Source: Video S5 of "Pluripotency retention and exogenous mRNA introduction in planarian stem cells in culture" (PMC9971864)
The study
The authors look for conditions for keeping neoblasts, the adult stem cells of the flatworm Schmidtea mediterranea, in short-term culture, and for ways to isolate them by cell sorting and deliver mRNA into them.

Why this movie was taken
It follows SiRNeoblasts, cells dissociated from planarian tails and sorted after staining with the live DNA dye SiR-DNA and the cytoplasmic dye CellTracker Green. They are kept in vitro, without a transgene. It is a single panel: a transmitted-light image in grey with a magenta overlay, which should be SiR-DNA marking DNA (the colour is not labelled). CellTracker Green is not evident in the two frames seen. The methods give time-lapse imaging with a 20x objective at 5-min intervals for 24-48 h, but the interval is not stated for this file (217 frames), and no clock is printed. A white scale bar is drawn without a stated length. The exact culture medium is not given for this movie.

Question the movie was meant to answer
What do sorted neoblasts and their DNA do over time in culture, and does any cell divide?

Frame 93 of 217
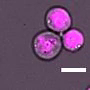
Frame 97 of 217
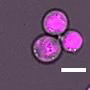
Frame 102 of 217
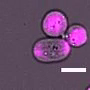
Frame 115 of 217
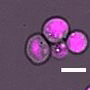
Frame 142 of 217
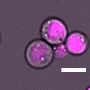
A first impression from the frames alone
Chromatin bridge through cytokinesis in a cultured neoblast that both daughters survive. Seen: after anaphase (frames 100-102) and cleavage, the notes record a faint SiR-DNA thread between the daughters in the separate DNA channel from about frame 105 to 118, after which it fades below detection. Both daughters stay intact to frame 217. Known: SiR-DNA with light can cause anaphase bridges in human cells (cited in note 15). Inference: the stain used to sort these cells may damage the divisions it is meant to reveal. The bridge may have snapped, been drawn in, or thinned out of view, so unequal DNA content in the daughters is possible. It is a single division, and the thread is not clear in the overlay sheets.

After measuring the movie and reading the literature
Faint DNA strand between dividing flatworm stem cells
In the one filmed division of a DNA-dyed flatworm stem cell, a thin strand of DNA stain joins, or almost joins, the two new nuclei for ten to twelve frames after the cell has pinched in two, then fades while both daughter cells stay in place.

Three tests this finding needs cannot be run on these files: whether the strand is continuous, whether dye or light caused it, and whether it harms the daughters. The count is one strand in the one division filmed with a DNA channel.

When a cell divides, its two sets of chromosomes should part before the cell is pinched in two. DNA left across the cut is a chromatin bridge.

A strand is there. The paper's mmc7 is the DNA channel of the same field and frames. The masses part at frames 100-102 and the furrow closes around 103-104. A narrow ridge then links them: 17.2±1.4 grey levels above its brighter flank at 108-113, against 5.4 at 102-104, 5.1 at 119-125 and about 1 on the nucleus's free side. In 11 of 12 frames from 105 to 116 it exceeds every later frame. Averaged over 108-113, spurs from both nuclei meet at 33, with flanks of 19-20, where the daughters touch. Separation and nuclear totals barely change when it disappears.

Several measurements cut the other way. At 104-106 predicted halo alone could account for the signal; the secure span is 107-116. The strand is weak just after anaphase, when a bridge should be plainest. Two facing arms with a gap of 3-4 pixels would look the same. Trailing chromatin is the best reading; a continuous bridge is slightly less likely than not. The daughters' DNA ratio depends on method (0.60-0.72, or 0.67 drifting to 0.99), so unequal inheritance can be neither claimed nor dismissed. Both daughters remain to frame 217, but no viability marker shows they are healthy.

The proposed cause is only plausible. The cells had 1 uM SiR-DNA for an hour, then removed. In human cells this dye with far-red light gave bridges in 12-14% of divisions at 5-min imaging with 100 nM, and none without that light. Those bridges are bulky and hold back all chromatids; here the masses part within about two frames and leave a thin strand, as a sporadic bridge might.

The source paper offers the movie as confirmation of true division. I found no mention of a bridge in the passages, Figures 1 and 2, supplement captions or Figure S3. Five searches returned no live neoblast bridge; the nearest planarian result is abnormal karyotypes after condensin knockdown. What is left as new is one case of a familiar event, and a reason to score segregation in many SiRNeoblast divisions.

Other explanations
1. Overlapping out-of-focus halo of two nuclei. Not excluded at 104-106. Against it at 107-116: about 16 predicted where about 34 is seen, and the ridge is narrow; when it goes, separation (27 to 24-27 pixels) and nuclear totals (18,764 to 17,382 and 11,886 to 11,333) hardly change. About 8%. A control on non-sister nuclei was not run.
2. Dye in cytoplasm or the midbody canal. For: it lies at the furrow and shows only after cleavage. Against: the flanks are 19-20, so a thin canal should not be brighter, and the spurs run into the nuclei. About 12%.
3. Refractile or autofluorescent granules. Against: granules at the small daughter are still seen at frame 217, when the strand is long gone (supplied sheets, by eye, not measured). About 3%.
4. Compression artefact. Against: it lasts over ten frames, follows the axis and is in both the overlay and the DNA file. About 2%.
5. Unequal DNA content as a consequence. Cannot tell: small/large signal is 0.60-0.72 by segmentation but drifts from 0.67 to 0.99 in a fixed aperture. Focus, neighbours and display scaling confound both.

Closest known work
Nearest, opened: PMC10509460. SiR-DNA with 640 nm light causes severe anaphase bridges in four human lines; in the two lines tested by interval, 12-14% at 5 min with 100 nM, and none without the light. Same: dye and a DNA link after anaphase. Differs: human cells, bulky bridges joining all chromatids and obstructing division; here one thin strand after clean separation. Left as new: only that such a strand is seen live in one planarian neoblast.
Opened: PMC5962532, SiR-Hoechst slightly raises gamma-H2AX at 1 uM without imaging and arrests cells in G2; no bridge reported in the passages found. PMC5771471, condensin knockdown in planarians gives abnormal karyotypes put down to nondisjunction; genetic, not a live bridge. PMC7979843, SirNeoblast method, 1 uM for 1 h; no segregation defect in the passages found.
Abstracts only: PMC8699595, PMC4855533, PMC12940321, chromatin bridges delay abscission in mammalian cells.
Five searches returned no live neoblast bridge; a title-and-abstract search can miss one.

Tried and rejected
- Weakest point along the axis against a mirrored halo: does not separate strand from halo at 104-106 and is raised again at 145-150; replaced by ridge height with a far-side null.
- Continuity: a 3-4 pixel gap fits equally.
- Daughter DNA ratio: two methods disagree; not used. The daughters' sum at 105-107 (about 31,800) is a little below the mother at frame 98 (35,067), so loss cannot be told from focus or threshold.
- Absence of a compact metaphase plate at 93-99: view angle and resolution prevent a judgement.
- Repeat: no independent division with a DNA channel.
- Not run: the ridge measure on non-sister nuclei.
- A check opened an unrelated paper through a wrongly recalled id; not used.

